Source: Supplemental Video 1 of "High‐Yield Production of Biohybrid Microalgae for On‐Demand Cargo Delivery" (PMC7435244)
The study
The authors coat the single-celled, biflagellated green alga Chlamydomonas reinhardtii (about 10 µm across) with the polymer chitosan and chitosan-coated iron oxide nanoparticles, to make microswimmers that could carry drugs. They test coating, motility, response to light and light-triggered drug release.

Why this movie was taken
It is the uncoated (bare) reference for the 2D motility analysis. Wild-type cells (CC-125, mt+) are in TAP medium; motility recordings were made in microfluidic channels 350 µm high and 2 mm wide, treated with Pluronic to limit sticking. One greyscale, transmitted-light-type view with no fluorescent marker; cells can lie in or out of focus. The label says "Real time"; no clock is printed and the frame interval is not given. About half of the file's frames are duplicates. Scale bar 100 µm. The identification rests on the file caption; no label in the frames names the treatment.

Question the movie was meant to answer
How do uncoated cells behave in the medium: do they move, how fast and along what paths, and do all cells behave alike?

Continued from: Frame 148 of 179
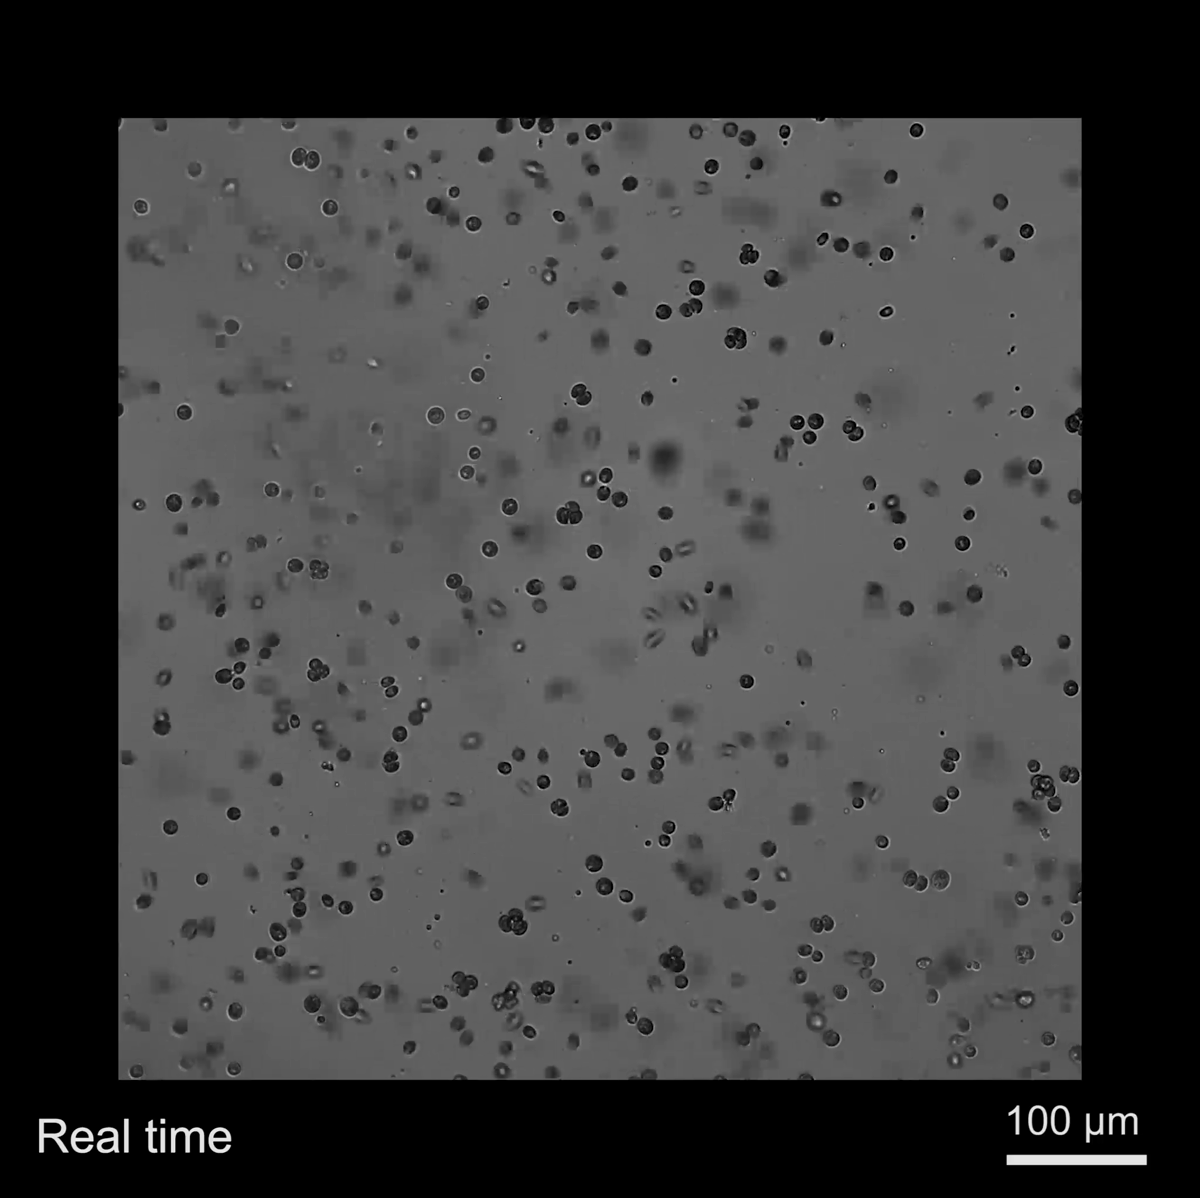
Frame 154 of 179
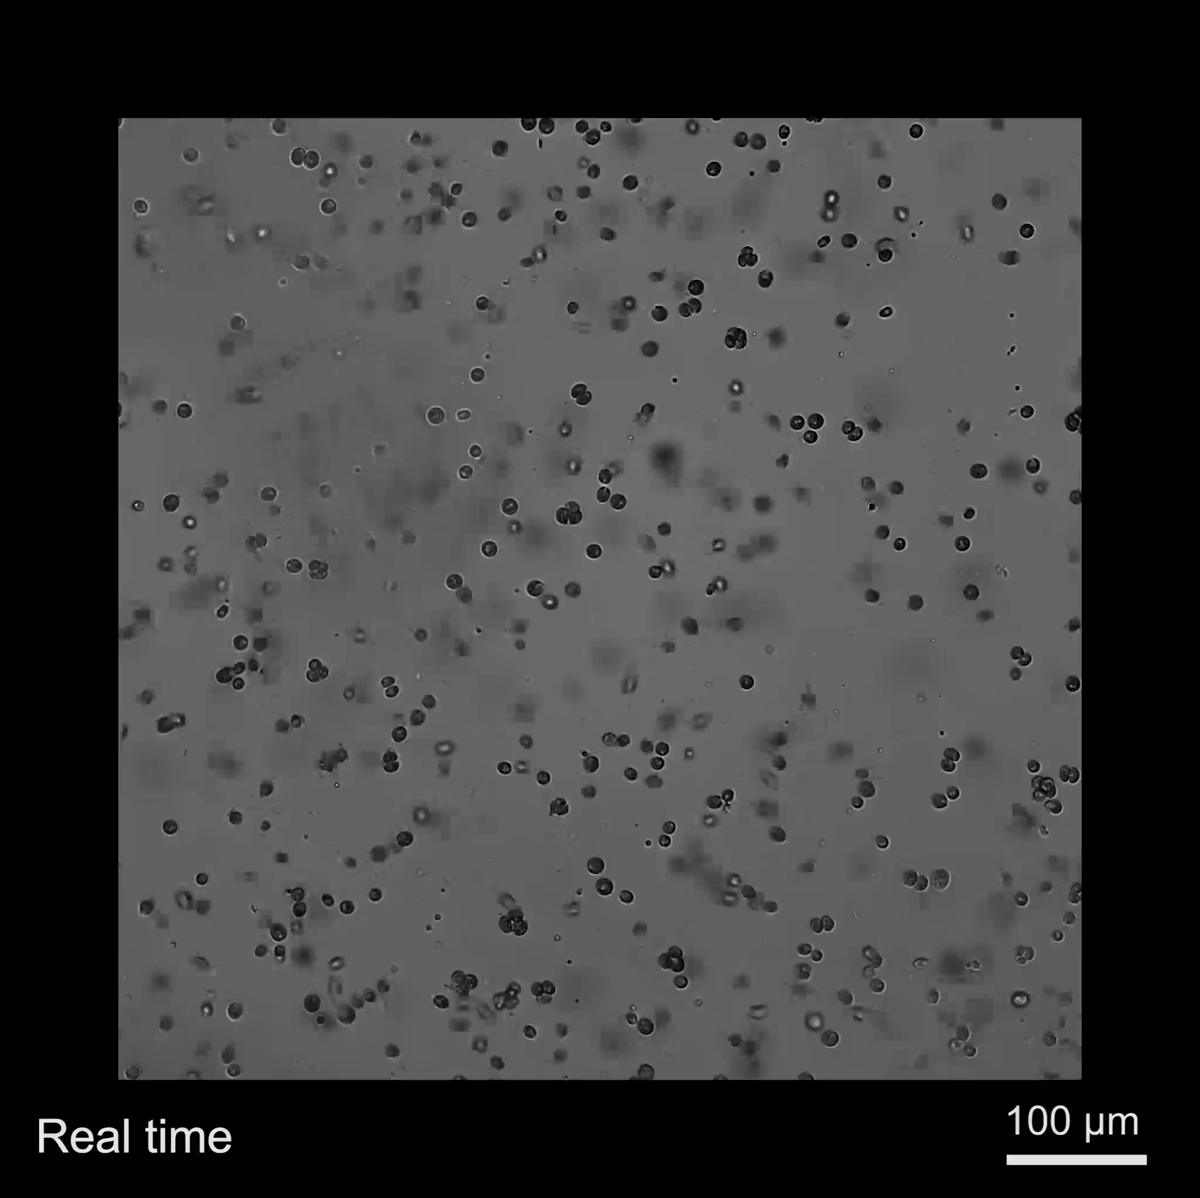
The swimmers again leave close neighbours on separate headings while settled cells stay put. Near the centre, two ovals that started about one and a half to two body lengths apart diverge: one covers about 29 µm, becoming rounder and bright-centred as it reaches a sharp cell, while the other swims roughly 35 µm the opposite way. A third, just above them, travels about 24 µm almost straight on yet another course. No shared current would separate them this way, so independent flagellar propulsion remains the best explanation.

A blurred cell beside a small sharp one nearby becomes ringed, then bright-centred, as it slides across its neighbour, probably changing depth or tilt. Higher up, an oval advances about 18 µm until it overlaps a settled cell; whether it will pass or stick is not yet clear. Most compact groups hold their places, so the uncoated population keeps both its vigorous swimmers and its non-travelling fraction.

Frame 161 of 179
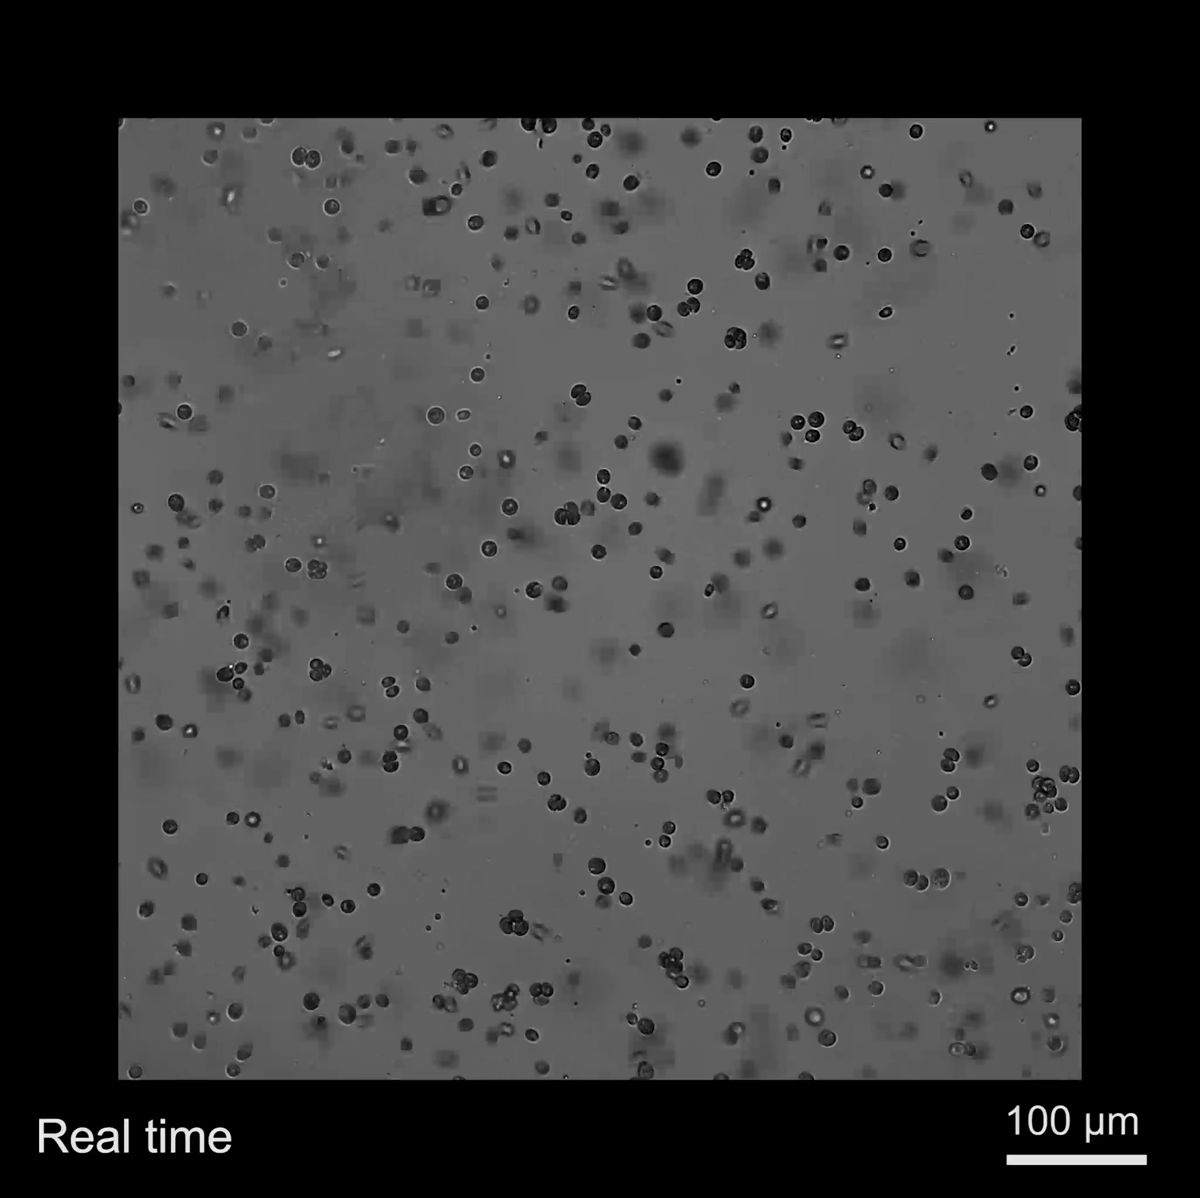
The swimmers keep clearing settled cells, and one overlap, probably the one left open in the last note, now resolves as a crossing. In the upper right, an oval lying over the edge of a sharp cell separates from it and ends about 24 µm away. The sharp cell hardly moves, so sticking did not occur, whether the swimmer touched it or passed at another depth. Below, another oval swims about 20 µm away from a settled trio, which also stays put.

Near the centre, two neighbours leave in nearly opposite directions, by about 17 and 27 µm, again pointing to independent flagellar drive.

Between them and the trio, a dark, blurred cell gains a sharp bright centre with almost no sideways displacement. It is probably swimming along the viewing axis or tilting, since settled cells nearby keep their focus. Most compact fours remain fixed, although one sharp single farther right creeps about 8 µm.

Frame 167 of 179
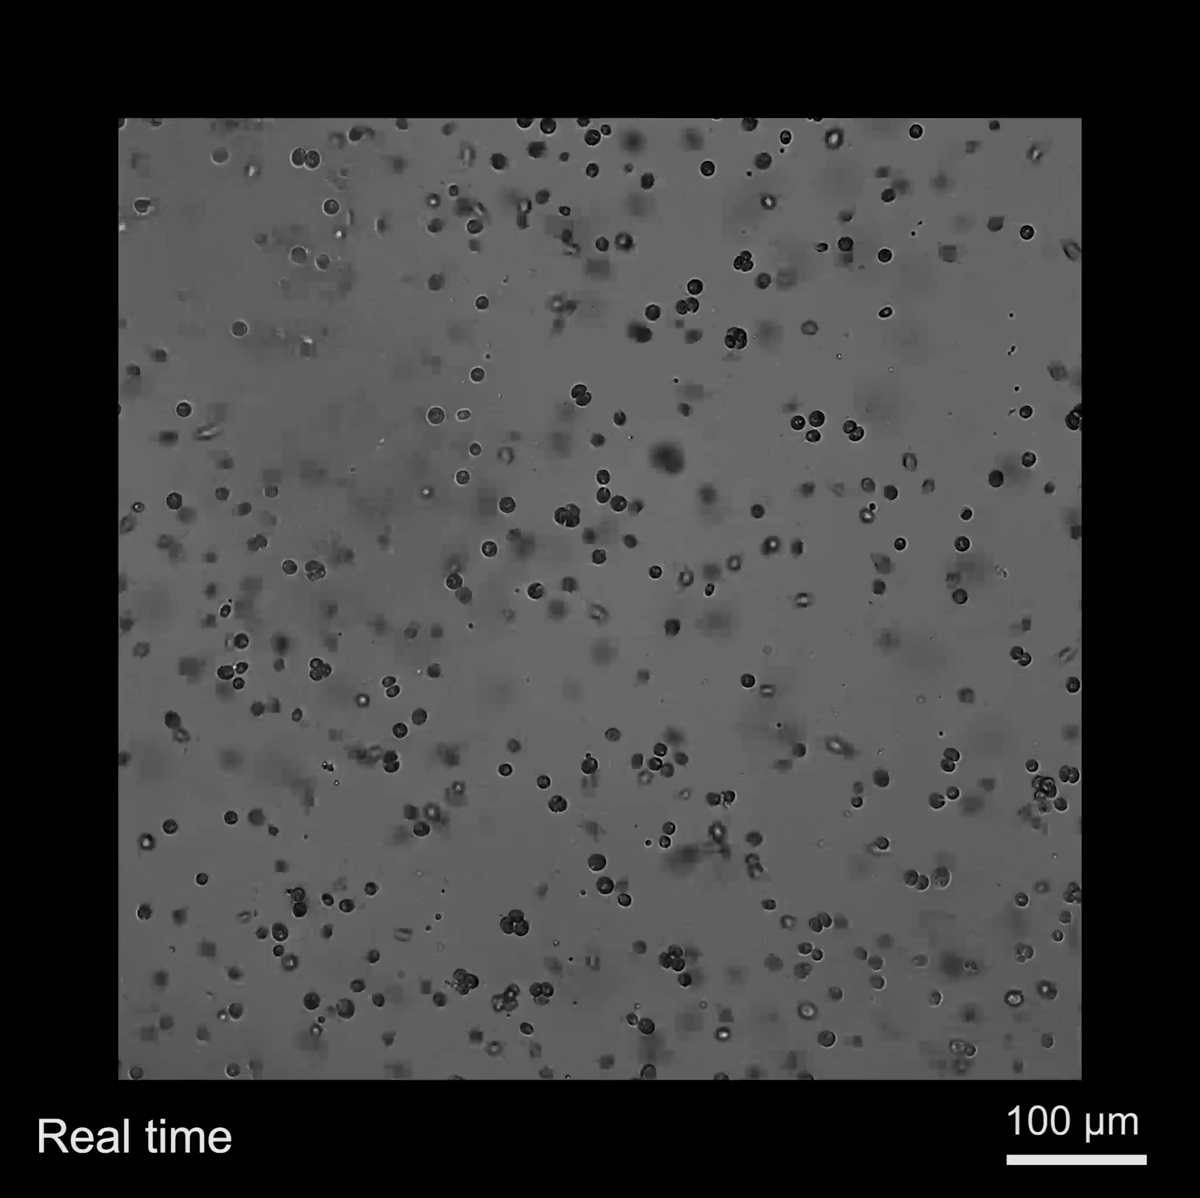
The swimmers continue to hold course after leaving settled neighbours, supporting the last note's reading that these were crossings without capture. In the upper right, the oval that cleared a sharp cell moves about 20 µm farther off, becoming more blurred, and the one leaving the settled trio adds roughly 17 µm. Near the centre, another oval covers about 24 µm almost straight in even steps.

A streaked oval above the trio swims about 22 µm toward a compact four. Its long axis swings and its outline becomes round as it nears the group, so it is probably steering and tilting out of the plane; the four stays still.

Left of and below the trio, probably the same cell that had gained a bright centre loses it again, while a grey blur beneath gains one almost in place. Such reversible, opposite changes beside groups that stay sharp fit individual cells moving through focus or tilting, rather than stopping or dying. The travelling and non-travelling fractions persist.

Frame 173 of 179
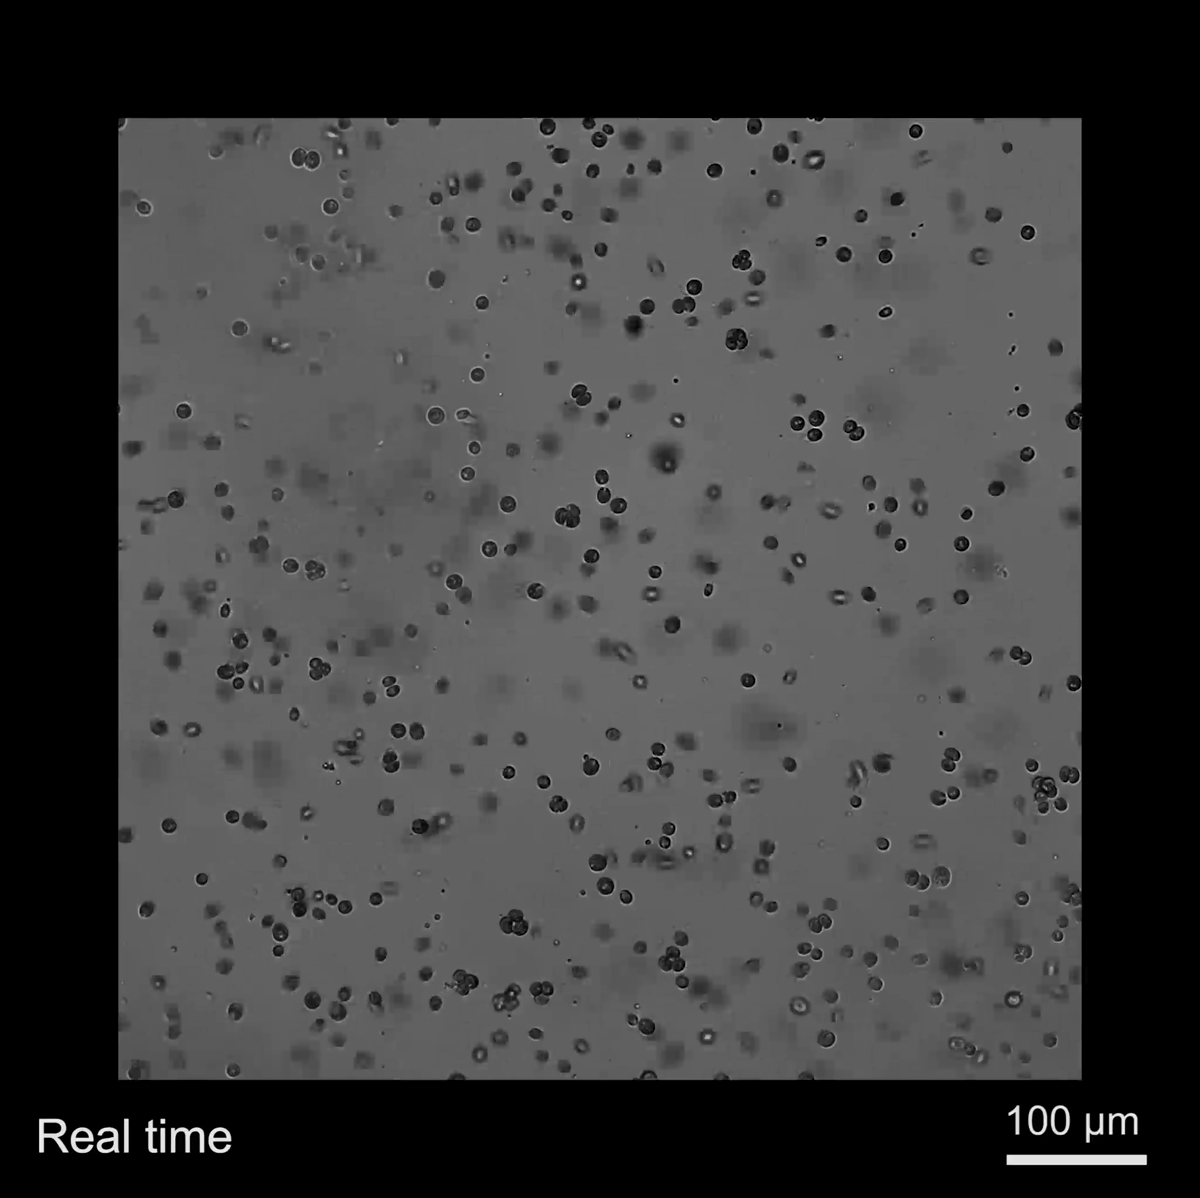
The swimmers turn as well as cruise, and one near the compact four reverses its heading. Probably the same cell that was nearing that group, it pauses as a round body, then swims about 14 µm back. It turned well short of the group, so collision is unlikely. Uneven flagellar beating probably swung it through the viewing axis.

Below and right of the settled trio, a round, ringed cell becomes a streaked oval and covers about 26 µm, its steps lengthening as expected of tilting into the plane. A nearby oval swims a similar distance almost straight in even steps, and another, below the centre, covers about 31 µm on a different course.

Between them and the centre, a cell gains and then loses a bright centre without shifting, while its dark neighbour gains one over about 9 µm. Settled cells stay sharp, so movement in depth or tilting remains likely. The trio and compact fours hold position, preserving the non-travelling fraction.

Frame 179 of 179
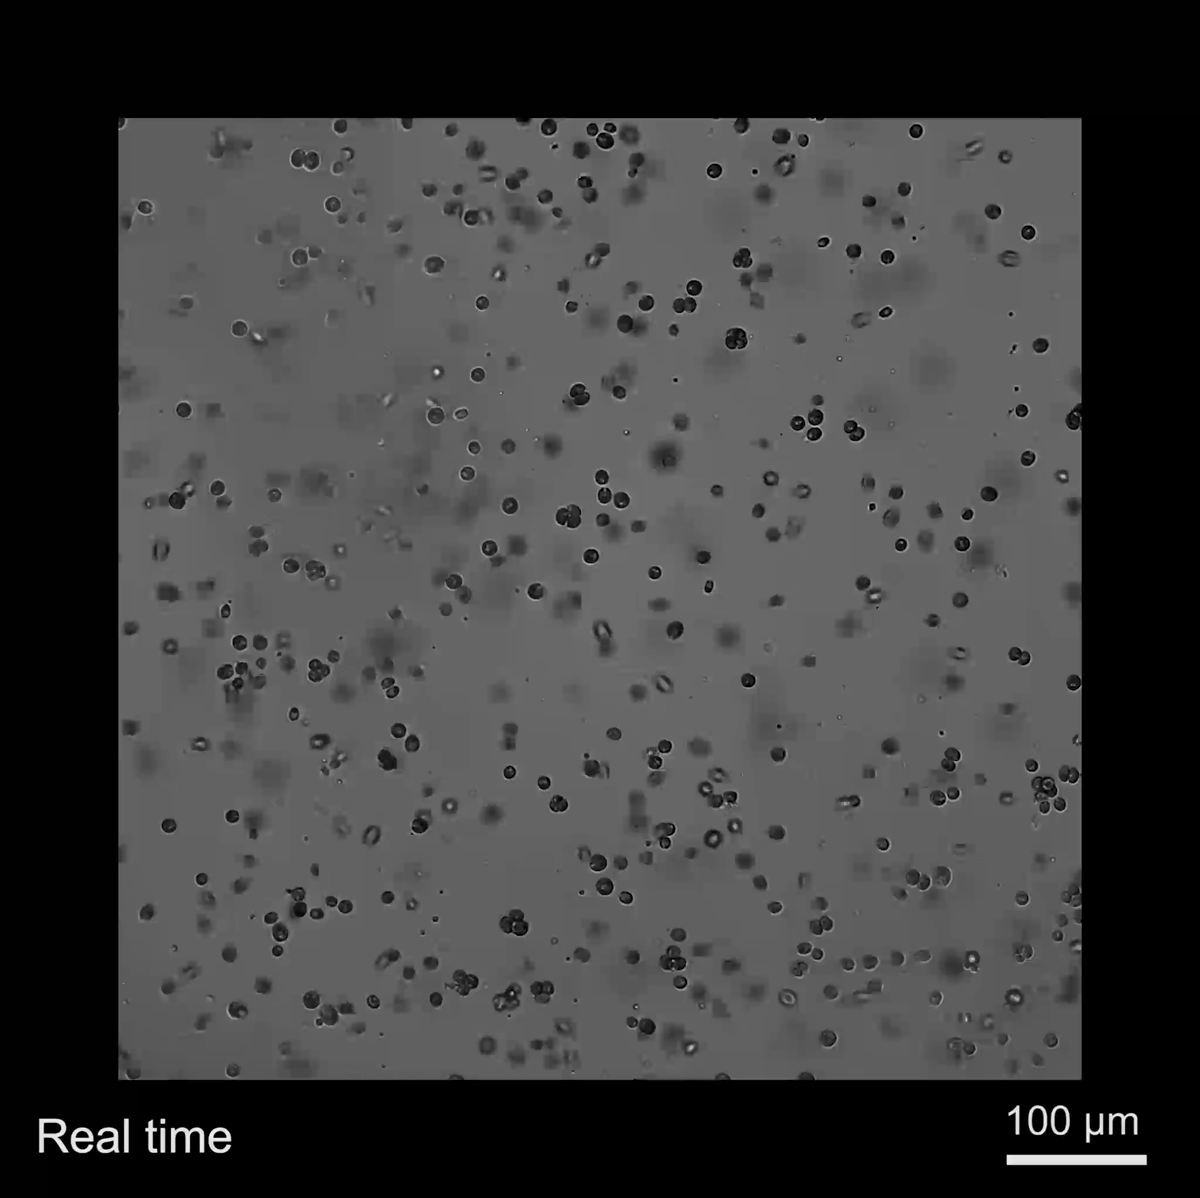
The swimmers keep driving and steering independently to the end. Near the centre, an oval cell covers about 36 µm almost straight in even steps. In the lower left, a round, blurred cell becomes a ringed oval and moves about 22 µm, its steps lengthening as expected of tilting into the plane. Its neighbour swims about 25 µm on another heading, arguing against a shared current. A third cell clears a settled single by about 12 µm and becomes bright-centred; the single stays put.

Beside them, two sharp cells lying side by side change arrangement: one stays while the other slides about 9 µm around it. The moving cell had drifted in from the side only shortly before, so this is not a long-standing pair held in one wall. A slow, weakly beating swimmer brushing past a settled cell is the likeliest reading, although brief adhesion is possible.

Most compact fours remain fixed. The uncoated baseline is therefore mixed: swimmers follow straight or curved paths in three dimensions beside a persistent non-travelling fraction. Absolute speed still needs the frame interval, and projected paths will underestimate it.

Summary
*Chlamydomonas* swims by beating two flagella, unresolved here; without continuous beating, viscosity stops it at once. At frame 62 the culture is a dense mixture of single cells, pairs, compact fours and larger clumps. By frame 67 it has separated into swimmers and cells that barely move, and both kinds persist to frame 179. Swimmers cover roughly 10 to 36 µm per five to seven frames, mostly along straight paths, with curves at frames 83 and 130 and a reversal at frame 173. Many change between oval and round, or through focus, so they probably tilt and travel through the channel's depth (clear at frames 95, 107 and 124). Neighbours diverge on opposite headings (frames 101 and 154), which argues for flagellar drive over shared flow. Swimmers pass settled cells with no confirmed capture (frames 148 and 161), although one slow cell comes up against a settled pair, displaces it about 8 µm and then almost stops (frames 112 to 124). Most tight groups keep their places, but looser ones rearrange. No clock is shown, so these times are frame numbers only.

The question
The movie answers the question largely, but without a calibrated speed. Uncoated cells move (frames 67 to 179), along straight or gently curved paths with independent headings (frames 83, 112, 130 and 154), and they do not behave alike. Of the objects that could be followed through about twelve frames, roughly 57% moved less than 3 µm and about 11% more than 20 µm; the rest lay between. Swimmers leave focus and are lost more often, so their share is undercounted. Fast, straight swimmers advance a median of 4.5 µm per new image. About one frame in three is a repeat; if that means 20 images per second shown in real time, their speed is about 90 µm/s, with most between 60 and 140, in keeping with other work (80 to 200 µm/s, PMC7006616). The frame rate is assumed, and projection shortens steep tracks. The large resting fraction need not typify bare cells: in the paper's biohybrid movie, followed the same way, only about 13% barely moved, while straight swimmers advanced somewhat less per image (3.7 µm). Density, focal depth or washing could differ between single recordings, so this does not measure the cost of coating.

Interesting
Tight pairs and fours persist throughout (frames 62 to 179), beside large, stationary singles. The groups may be daughters still inside the mother wall, and the large cells may be nearing division; *Chlamydomonas* resorbs its flagella just before dividing (PMC3273483), so immobility may be partly a cell-cycle effect. Not every group fits: in one trio a member slides about 9 µm between its neighbours (frames 112 to 142). I am moderately sure of the tight groups, less of the large cells. Flagellar staining, lytic-enzyme treatment and synchronised cultures would test this.

The resting cells are not all at rest. Of 124 cells and particles followed through nearly the whole recording, 40 end within 3 µm of their start, and most of the others wander about 3 to 20 µm. The widest wanderers spread roughly in proportion to time, as in a random walk. Surface gliding is tempting, but it runs at about 1 to 1.5 µm/s (PMC3679542), too slow for creeps of 5 to 8 µm per interval (frames 71, 118 and 124) on the assumed timing. Weak beating or stirring by swimmers is likelier, with modest confidence; *Chlamydomonas* is known to drag nearby particles in rare close encounters (PMC4992151). High-speed imaging of flagella, and killed cells or beads among swimmers, would decide.

One swimmer pauses as a round body, then reverses well short of a group (frames 167 to 173). This may be a spontaneous turn after the flagella lose synchrony; confidence is low from one cell. Three-dimensional tracking with flagellar imaging would test it.

